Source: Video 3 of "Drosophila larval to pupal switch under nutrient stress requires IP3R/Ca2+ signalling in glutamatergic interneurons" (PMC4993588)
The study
The authors ask how neurons help Drosophila larvae pupariate when dietary protein is lacking. They combine genetics with live imaging of dissected third-instar larval brains, from larvae kept on normal or protein-deprived (sucrose only) food.

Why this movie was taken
It tests the link between cholinergic neurons and glutamatergic neurons of the mid-ventral ganglion (mVG). Cholinergic neurons (ChaT-LexA) express the red-light-activated channel CsChrimson; glutamatergic neurons (VGN6341 driver) express the calcium sensor GCaMP6m, brighter when calcium rises. A 633 nm laser activates CsChrimson while a 488 nm laser images GCaMP6m. Single panel, one confocal XY plane, 20x objective, ex vivo brain in saline and agarose. The signal is shown in false colour, apparently blue for low and red to white for high (no key given). One frame every 1.5 s, printed clock 0.0 to 598.5 s. No scale bar. Diet and the start and end of the light stimulus are not stated for this movie; a control genotype is presumed.

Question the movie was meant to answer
What, if anything, happens to calcium in the glutamatergic mVG neurons when cholinergic neurons are optogenetically activated, and in which cells and when?

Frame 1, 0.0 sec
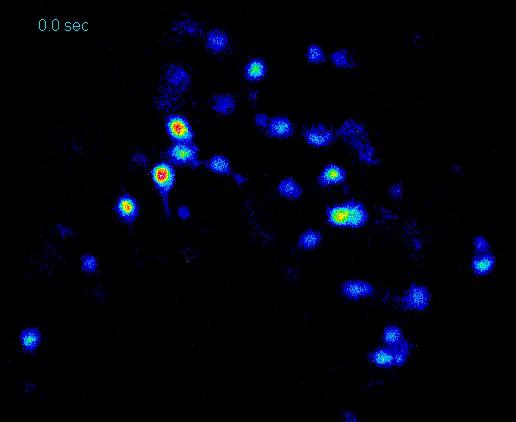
The glutamatergic neurons of the mid-ventral ganglion form a scattered set of about forty cell bodies in this optical plane, several of them very faint, each reporting its own calcium through GCaMP6m. Insect central neurons are typically unipolar: the soma sits in the outer rind and sends one neurite into the neuropil, where synapses form. One strongly signalling cell shows what is probably the start of such a neurite, as a thin tapering process.

The cholinergic neurons carry CsChrimson but no visible reporter here, so they can be judged only by their effect. In flies, acetylcholine is the main fast excitatory transmitter. If these cells drive the glutamatergic neurons, directly or through interneurons, calcium should rise by entry through nicotinic receptors and voltage-gated channels, or by muscarinic, IP3-mediated release from stores.

At this moment most somata have low signal, while a few, including a neighbouring group on one side, are much brighter. That could reflect ongoing activity, but also more sensor or better focus, so each cell must be compared with itself over time. I take this as a provisional baseline, since the stimulus timing is not given and the 488 nm imaging light can itself weakly activate CsChrimson.

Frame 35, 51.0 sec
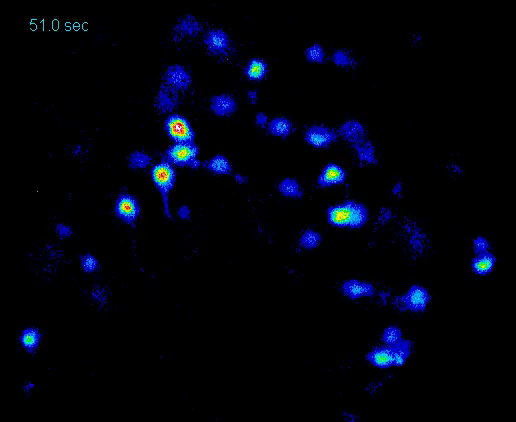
The glutamatergic neurons show no shared jump in calcium, but one of them switches on by itself. A very faint soma in the outer row on the bright group's side, almost invisible until about 43 s, becomes clear within a few seconds around 46 s and is still bright at 51 s. The cell just beyond the neurite-bearing soma shows weak, broken traces of its own neurite at about the same time. No light label is present, so this small event is spontaneous, or at most helped by 488 nm light partly opening CsChrimson in the cholinergic cells.

Many other somata instead brighten slightly and gradually over the 51 s: the top cell of the bright group and the middle cell touching it, the brighter cell of the far lateral pair, faint somata beyond the bright group, and one in the cluster at the far end of the opposite row. The neurite-bearing soma goes the other way and falls a little.

GCaMP6m responds to firing within about a second and decays over a few seconds, so a strong, synchronised cholinergic volley should have appeared as a jump between frames. A slow creep up in many cells with a fall in others is what slight focal drift gives as a curved rind passes through the plane. I treat this as baseline, with that drift to discount and with some neurons already active on their own.

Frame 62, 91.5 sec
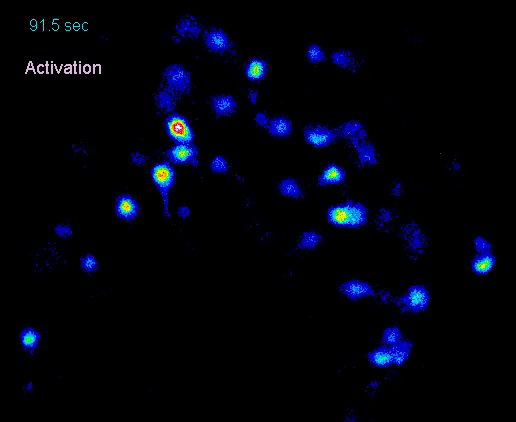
The glutamatergic neurons do not answer the light with a rise; instead a small group lowers its calcium together. The movie marks "Activation" from 60.0 s, presumably the 633 nm laser opening CsChrimson in the cholinergic cells, which confirms the earlier frames as baseline. Small opposite dips in many cells around that moment begin several seconds before the label and look like a focal jolt. The very faint outer-row soma, lit since about 46 s, fades at about 73 s, so its event neither began nor was sustained by the light.

Fast nicotinic drive should act within milliseconds and lift GCaMP6m within a second or two, so half a minute without a rise argues against strong, direct excitation of these somata. Muscarinic signalling or build-up through interneurons could be slower, and weak CsChrimson activation or a control genotype would look the same.

Between about 80 and 92 s, the middle cell of the bright group, the faint somata flanking it and a small spot along their row dim together, and a cell on the opposite side falls with them. The touching top cell and the far lateral cell do not. A drop shared across the midline and absent from close neighbours is probably a real fall in calcium: these cells were in a raised state when recording began and have now left it. It starts about 20 s into the light, so inhibition recruited by cholinergic drive is possible; in another larval circuit, acetylcholine hyperpolarises a glutamatergic interneuron through muscarinic receptors [PMC6733798]. A spontaneous end to the raised state fits equally well.

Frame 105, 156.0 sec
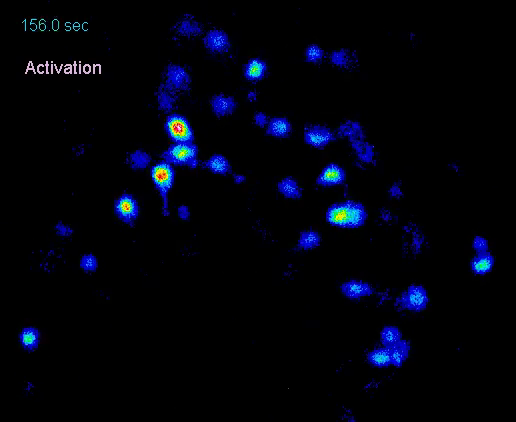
A small set of glutamatergic neurons raises its calcium together, while most of the population stays at rest. The middle cell of the bright group, the faint somata flanking it and a small spot further along the same row hold low until at least 135.0 s, gain signal by 145.5 s and are clearly brighter at 156.0 s. The small spot may be a neurite or another soma. On the opposite side, the cell that fell with this set near 90 s climbs again too, somewhat more gradually, reaching half its rise at about 153 s.

The touching bright cell and the neurite-bearing cell do not jump with them, and a thin process between the middle cell and its inward neighbour brightens at the same time. These are therefore the same cells leaving and re-entering a raised calcium state, on both sides of the midline. They probably share input or electrical coupling, and a rise over some ten seconds suggests a building burst of firing or store release.

The link to cholinergic drive is weak. The rise begins about 80 s after activation and largely restores a state already present before the light, so spontaneous, slowly alternating network activity fits at least as well as delayed recruitment through interneurons.

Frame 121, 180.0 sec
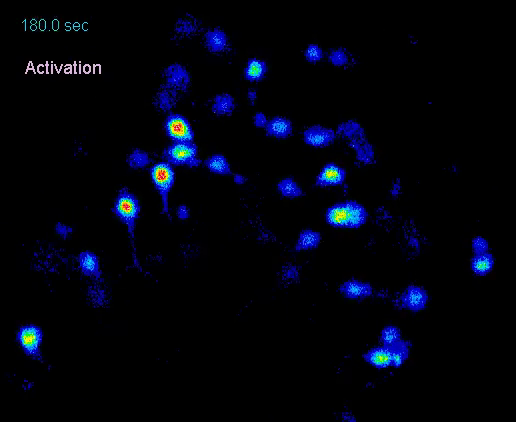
A second set of glutamatergic neurons now raises its calcium, one cell after another along one side of the ganglion and, at nearly the same time, on the other. The soma just beyond the neurite-bearing cell leads: its neurite, hardly visible at 163.5 s, shows as a long, bent process at 168.0 s, and the soma brightens moderately. On the opposite side, a soma that was almost invisible emerges by about 171 s, with faint traces of a process running toward the midline, and one cell of the far-end cluster rises with it. The very faint outer-row soma that lit briefly before the light returns by 172.5 s, and its dim neighbour and the outermost cell rise between 172.5 and 180.0 s, the latter showing a tapered neurite base.

Signal in both neurite and soma suggests firing or synaptic drive, not just a change in the soma. The stagger over about 10 s across both sides probably reflects slow recruitment through interneurons or a travelling network wave. The first set stays raised, and the neighbours of the rising cells do not change with them, so a focus shift does not explain it.

Onset more than 100 s after activation still argues against fast direct cholinergic drive, but spreading recruitment makes a delayed response more plausible; spontaneous activity is not excluded.

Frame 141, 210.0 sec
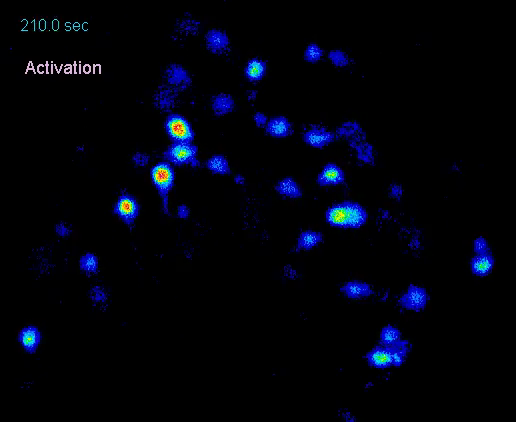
The second set of glutamatergic neurons loses its raised signal while the "Activation" label stays on, so the rise was transient rather than a sustained response to cholinergic drive. The soma that led the rise peaks around 190 to 196 s. Its neurite stays visible to 195.0 s, breaks up by 199.5 s and is almost gone by 210.0 s, while the soma falls about halfway back. The outermost cell and its dim neighbour drop around 204 s, and the faint opposite-side soma and the far-end cluster cell follow within several seconds. The very faint outer-row soma is still lit at 210.0 s.

Firing has probably stopped, with pumps clearing the thin neurite faster than the bulky soma. Cells on both sides return within about 8 s of one another, as they rose, which points to shared input ending rather than to each cell timing its own burst.

The first set starts down as well: its faint outer soma, middle cell and opposite-side partner have lost roughly half their rise by about 210 s. The original neurite-bearing cell and the touching bright cell barely change, so this is again a selective change in calcium. A population-wide cholinergic response is still absent after 150 s of activation.

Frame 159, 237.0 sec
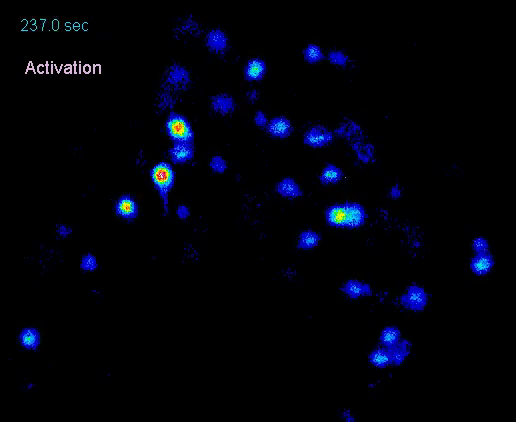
The glutamatergic neurons that had risen now return to lower calcium while the "Activation" label stays on, so neither rise was sustained by continued cholinergic stimulation. In the first set, the middle cell of the bright group, the soma on its inward side and the process between them fade mostly by about 223.5 s and then stay low, and the small spot along their row drops out at about 214 s. Their opposite-side partner sinks with them. In the second set, the very faint outer-row soma is the last to go, at about 222 s, after the leading soma, outermost cell and far-end cluster cell.

The neurite-bearing cell instead holds or brightens slightly, which argues against simple bleaching or population-wide inhibition. Its slow gain mirrors a slow loss in the top cell and many outer somata, as a gradual focal drift would give; the first set's drops are faster and confined to its own members.

The first set has now left its raised state, re-entered it and left it again within about 150 s, the last time for about 70 s. This could be a slow network alternation or waning indirect drive. About 175 s into activation, a general excitatory response is still absent.

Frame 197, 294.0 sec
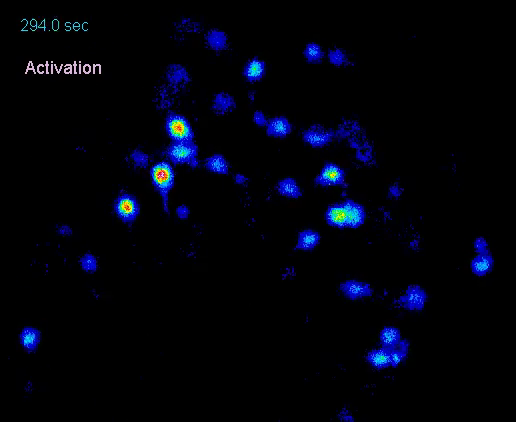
The first set of glutamatergic neurons enters its raised calcium state for the third time, including the start of the movie, and again does so on both sides. All hold low through 274.5 s; by 285.0 s the middle cell of the bright group, its inward neighbour and the small spot along their row have strengthened. By 294.0 s the faint outer soma is back, the opposite-side partner has risen markedly, as it did in the previous rise, and a dim cell of the far-end cluster brightens.

The touching bright cell, the neurite-bearing cell and the soma lying between the two sides barely change. This selectivity across both sides, with the same members each time, identifies a recurring group rather than a shift of focus. Shared, slow bursts of input could produce it, perhaps through interneurons crossing the midline.

Onset comes over 220 s into activation, and the previous rise began about 140 s earlier. Recurrence under constant light suggests a slow network rhythm, which cholinergic drive might promote but which could be spontaneous, as the first raised state preceded the light.

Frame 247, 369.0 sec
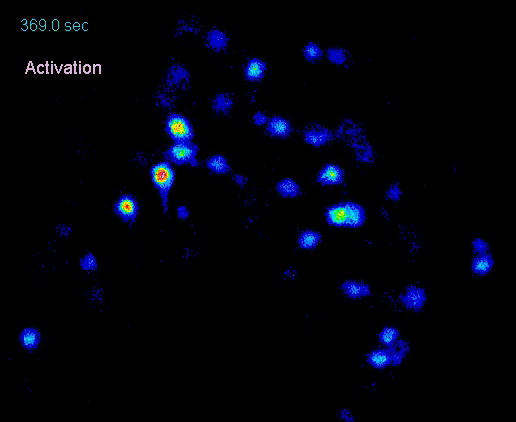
The second set of glutamatergic neurons repeats its earlier calcium transient, in a similar order, and then returns to rest. The soma that led before is again among the first: its neurite reappears by 306.0 s, when the outermost cell is still low, and the faint opposite-side soma emerges with it. The very faint outer-row soma follows by about 307.5 s and the outermost cell by about 312 s, all staying high at 331.5 s, joined by the same far-end cluster cell. The dim neighbour takes only a small part this time. The leader's neurite retracts from view by 357.0 s, and the somata are near their starting levels by 369.0 s.

The first set begins to split. Its inward soma and small spot stay raised throughout, while its faint outer soma and opposite-side partner decline from about 345 s and are low or part-way down by 369.0 s. Its members can therefore leave the shared state separately.

Both sets have now recurred after about 140 s, with the second again following the first by about 20 s. This suggests a slow wave spreading through shared interneurons, and weakens the waning-drive idea of 237.0 s. The adjacent neurite-bearing cell stays steady, which argues against drift. With the light constant for about 305 s, cholinergic drive might permit such a rhythm, but nothing here shows it causes it.

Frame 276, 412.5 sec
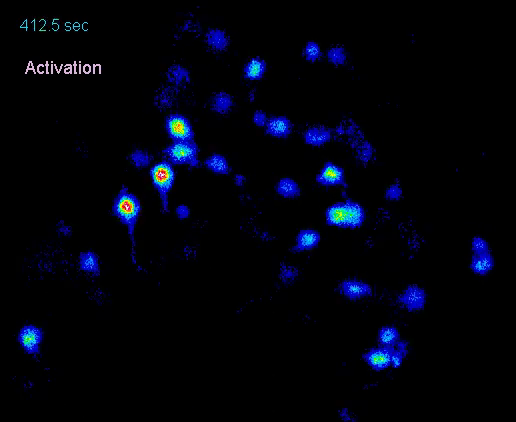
The second set of glutamatergic neurons fires a third calcium transient, again starting in the same cell. Its leading soma shows only a trace of neurite through 397.5 s; by 405.0 s the soma has brightened sharply and its long process is filled. The faint opposite-side soma and the same far-end cluster cell rise at about 405 s, and the dim neighbour and the outermost cell only between about 409 and 414 s, the outermost with its tapered base showing. The very faint outer-row soma, a full member before, barely brightens, so membership varies from burst to burst. The original neurite-bearing cell changes little.

A fast onset filling soma and neurite, followed by other cells on both sides, fits a burst of firing and then recruitment through shared interneurons.

The first set has no new onset here because most of it never switched off: its inward soma and small spot have stayed raised since about 285 s. Only its faint outer soma and opposite-side partner, which had dipped, climb again from about 380 s. The second set's burst therefore does not need a fresh onset of the first set.

This repeat comes after roughly 95 s, so the 140 s rhythm I proposed was too regular. Cholinergic drive under constant light might shorten the interval, but spontaneous bursting is not excluded; in isolated larval nervous systems, spontaneous motor waves recur at around 10 mHz, about once per 100 s [PMC4918770].

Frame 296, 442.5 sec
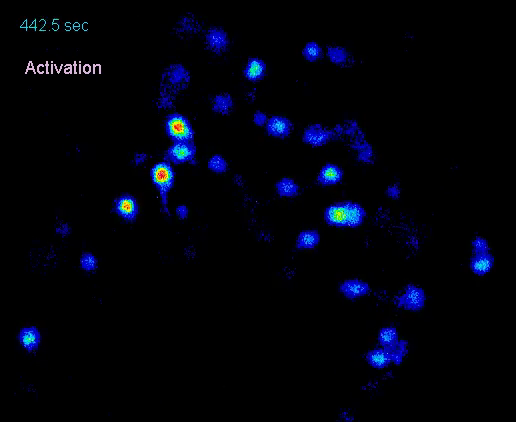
The second set of glutamatergic neurons ends its third calcium transient. The leading soma peaks around 412.5 to 417.0 s; its neurite fades by 423.0 s, is only traces at 427.5 s and gone by 432.0 s, while the soma declines more slowly. The outermost cell stays high until about 427.5 s, then falls and loses its tapered base, together with the faint opposite-side soma. The far-end cluster cell fades over the same time, and an opposite-side soma loses its short process late. The onsets were spread over about 12 s, but the falls nearly coincide at about 433 s, as if a shared input ended. Calcium clearance, faster in thin neurites, would explain the neurite going first.

The first set then leaves its raised state after about 155 s: the middle cell, both flanking somata, the small spot and the opposite-side partner all drop around 440 s.

Meanwhile the top cell of the bright group brightens and faint somata beyond it become clearer, while the neurite-bearing cell starts to fall. These slower, opposite changes across many cells probably mark the focal drift reversing direction, and are separate from the bursts. About 380 s into activation, neurons still show only transient, cell-specific changes, with no sustained population response to cholinergic drive.

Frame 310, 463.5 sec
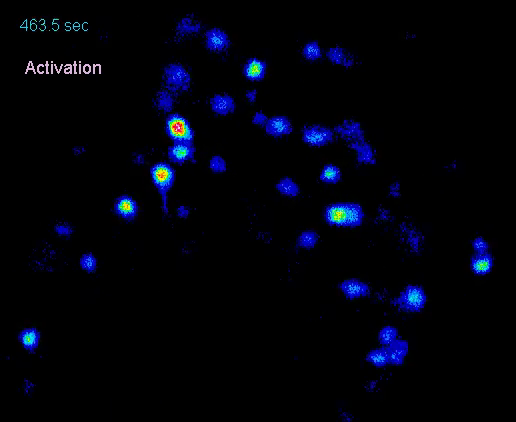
The glutamatergic neurons produce no new calcium burst here, about 400 s into activation. The first set finishes leaving its raised state: the small spot along its row disappears, its inward soma settles low, and its opposite-side partner reaches a low level. The leading soma of the second set keeps declining without its neurite, as expected after its burst. Both sets are now quiet together, as they were before the rise near 285 s.

The other changes are slow and opposite in sign. The top cell of the bright group gains signal, and the faint somata beyond it sharpen. On the opposite side, faint cells at the outer edge and the brighter cell of the far lateral pair also strengthen. Two inner opposite-side somata and the neurite-bearing cell fall. Waning input to inner cells with weak recruitment of outer ones could do this. More probably, the focal plane is moving slightly through a curved rind, favouring outer cells on both sides: these cells all change along one shared slow time course, without the sharp steps that mark the bursts.

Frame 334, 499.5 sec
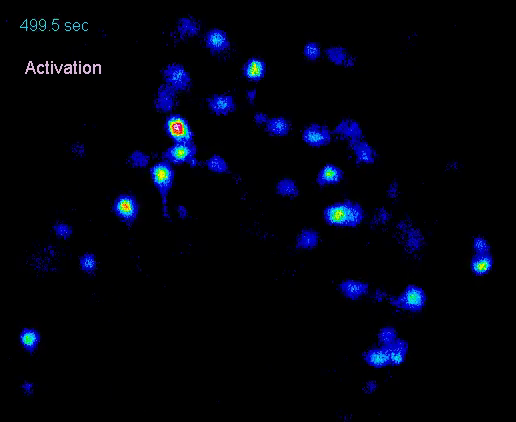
The first set of glutamatergic neurons begins another calcium transient, after being low for almost 60 s. It stays flat through 493.5 s. By 499.5 s its faint outer soma is back, the middle cell of the bright group has strengthened modestly, and the soma on its midline side has brightened. A fine, broken process now appears between these two, with a fainter trail beyond toward the midline, probably neurites filling with calcium. The same opposite-side partner rises again. Far-end cluster cells strengthen slightly earlier, from about 487.5 s, and the second set's leading soma starts to climb at almost the same moment as the first set.

Meanwhile the neurite-bearing cell dips slightly, in line with its slow focal trend, and the touching bright cell holds. Onset within about 6 s in the same recurring subset spanning both sides fits shared synaptic input, not slow drift through a curved rind. The interval since the first set's last onset is about 215 s, against 140 s before, so its switching is irregular. About 440 s into activation, such bursts could still be spontaneous, or merely permitted by cholinergic drive.

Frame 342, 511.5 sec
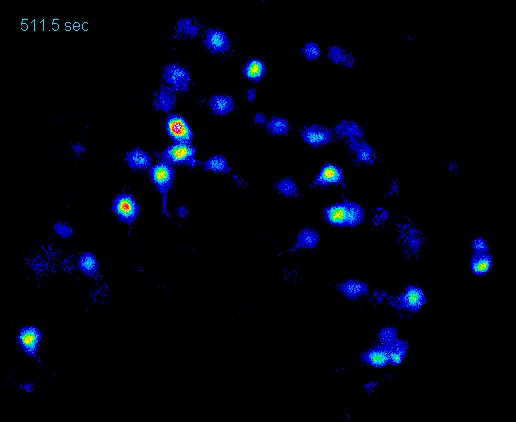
The second set of glutamatergic neurons joins the first in a shared calcium transient, just as the cholinergic drive apparently ends. In the first set, the middle cell of the bright group and its faint outer soma keep rising, clearly by 505.5 s. The second set's leading soma strengthens and shows traces of neurite from about 505.5 s, the very faint soma emerges by then, and the outermost cell rises last, at 510.0 to 511.5 s, with its tapered base. The opposite-side cell brightens and extends short processes, while a dimmer cell near it also shows one. The neurite-bearing and touching bright cells hold.

This repeats the familiar order, with the second set following sooner, which suggests stronger coupling through shared interneurons, though slight focal change could still reveal neurites.

The "Activation" label goes off between 510.0 and 511.5 s, after about 450 s. The burst began under light, so stopping it cannot have caused it; whether bursts continue afterwards will help test their dependence on cholinergic drive.

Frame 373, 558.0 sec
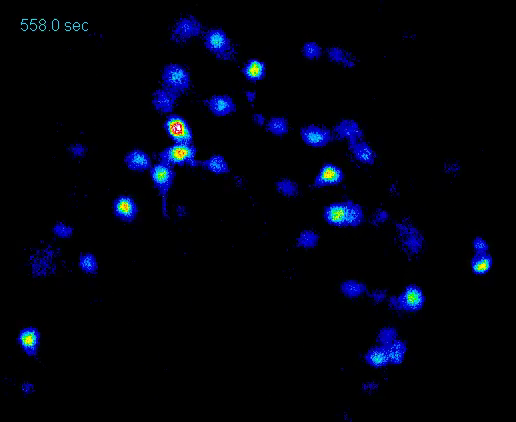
The second set of glutamatergic neurons carries its calcium transient through the end of cholinergic stimulation and lets it subside tens of seconds later. With the light off, the outermost cell still climbs, peaking at about 519 to 526.5 s, and its dim neighbour strengthens until about 526.5 s, both more strongly than in any earlier burst. The leading soma briefly shows a long, thin neurite at 519.0 s that then breaks up, and declines slowly from there. The outermost cell stays high until 550.5 s, then drops by 558.0 s, when the very faint soma is lost. The faint opposite-side soma and the far-end cluster cell fade in the same few seconds.

CsChrimson closes in well under a second, so this burst does not need light moment by moment. It lasts about 40 to 45 s, against roughly 20 to 45 s for the earlier ones depending on the cell, so removing the light did not cut it short. That suggests a self-limiting network event or slow store release.

The first set holds instead: its middle cell, outer soma and opposite-side partner stay raised, and the partner keeps its short process on the midline side. The two sets are therefore less tightly coupled than I suggested at 511.5 s. Whether a new burst starts without light remains untested.

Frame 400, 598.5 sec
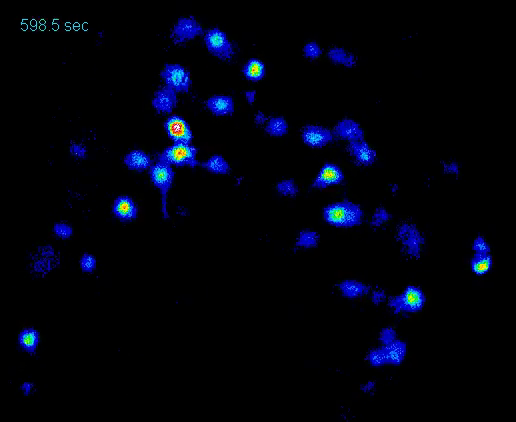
The second set of glutamatergic neurons settles to rest and starts no new burst in the 87 s after cholinergic stimulation ends, while the first set stays in its raised calcium state. The second set's outermost cell finishes falling by about 571.5 s and stays low without its tapered base, and the far-end cluster cell fades to its neighbours' level, consistent with calcium clearance after firing stops. The leading soma holds without refilling its long neurite. The first set's middle cell, outer soma, inward soma and opposite-side partner all remain raised at 598.5 s, almost 100 s after they switched on and about 87 s after the light went off. The neurite-bearing cell keeps sinking along its slow course while outer somata brighten, probably from focus.

The second set's quiet does not show that bursting needs light: it last began about 502 s, and its earlier intervals were roughly 95 to 137 s, so a new burst was barely due. The first set's persistence shows that its raised state does not need continuing light.

Across the movie, cholinergic activation produced no prompt, shared or sustained rise, and its end no prompt fall. One set was already raised before the light and kept switching during and after it. The recurring transients are real calcium events in two small groups, probably spontaneous network activity, though weak indirect cholinergic drive, ineffective CsChrimson and a control genotype cannot be separated here.

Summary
Glutamatergic neurons of the mid-ventral ganglion report their calcium through GCaMP6m, while cholinergic neurons carrying CsChrimson are seen only by their effect. Most of the roughly forty cell bodies showed no light-locked change when activation began at 60.0 s or ended after 510.0 s. Two small sets instead switched between low and raised calcium, each with members on both sides of the midline. The first set (the middle cell of the bright group, the somata flanking it, a small spot along their row and an opposite-side cell) was already raised before the light. It fell at about 80 to 92 s, was raised from about 147 to 214 s and from 285 to 441 s, though two members dipped around 360 s, and rose again near 501 s, staying up to the end. The second set (a leading soma and its neurite, outer-row somata, a faint opposite-side soma and a far-end cluster cell) burst from about 169, 306, 402 and 502 s. One outer-row member had also lit weakly at 46 to 73 s, starting before the light.

Separately, many outer somata brightened, dimmed and brightened again over minutes, while the neurite-bearing cell and other inner cells did the reverse. This slow mirror-image course is probably focal drift. It does not explain the bursts, which take about 5 to 15 s to switch, recur in the same cells and spare close neighbours.

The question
The movie answers partly. No prompt, population-wide or sustained calcium rise followed cholinergic activation, and no prompt fall followed its end. The first clear change under light was a fall in the first set, about 20 s after onset, and the first rise came about 80 s after onset. These neurons can respond together: in a companion recording from the same study (Video 1, protein-deprived larvae), carbachol raises calcium in most of the visible neurons within about 16 s, and this is absent in the itpr mutant (Video 2).

The first set's raised state existed before the light and lasted about 87 s after it, so it does not need light. Full bursts of the second set were seen to begin only during light, but the 60 s baseline and 87 s afterwards are both shorter than the roughly 95 to 137 s between them. Cholinergic drive could therefore still promote them. Later work from this field says optogenetic activation of one cholinergic sensory class does activate these neurons, and that blocking such input after transients have begun, following amino-acid withdrawal, does not stop them [PMC6246885]. Slow, delayed recruitment thus remains possible, but spontaneous activity seems most likely here. Ineffective CsChrimson and a control genotype are not excluded.

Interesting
1. The first set behaves like a two-state switch: the same cells on both sides enter and leave a raised state lasting about 70 to 155 s. This could be shared input from bilateral interneurons, electrical coupling or a plateau potential. Confidence that it is a real calcium event is high; confidence in the cause is low. Voltage imaging, gap-junction knockdown and tetrodotoxin would separate these.

2. The second set fired four times in a similar order, the same leading soma first or among the first, about 20 s after the first set's onset twice, without a fresh onset once, and almost together with it once. It may be a local network recruited by a leader. Intervals near 100 s resemble those of spontaneous motor waves in isolated larval nervous systems, about 10 mHz [PMC4918770], though those waves last only 5 to 10 s. Silencing the leader, and recording motor activity alongside, would test both ideas.

3. The second set's last burst outlived the light and was the strongest in its outermost cell and the dim neighbour. Each burst may be self-limiting, through sustained firing or slow IP3-mediated store release. Confidence is low. IP3 receptor knockdown in these neurons, and longer recordings before and after light with matched no-CsChrimson or no-retinal controls, would show whether light changes their rate or size.

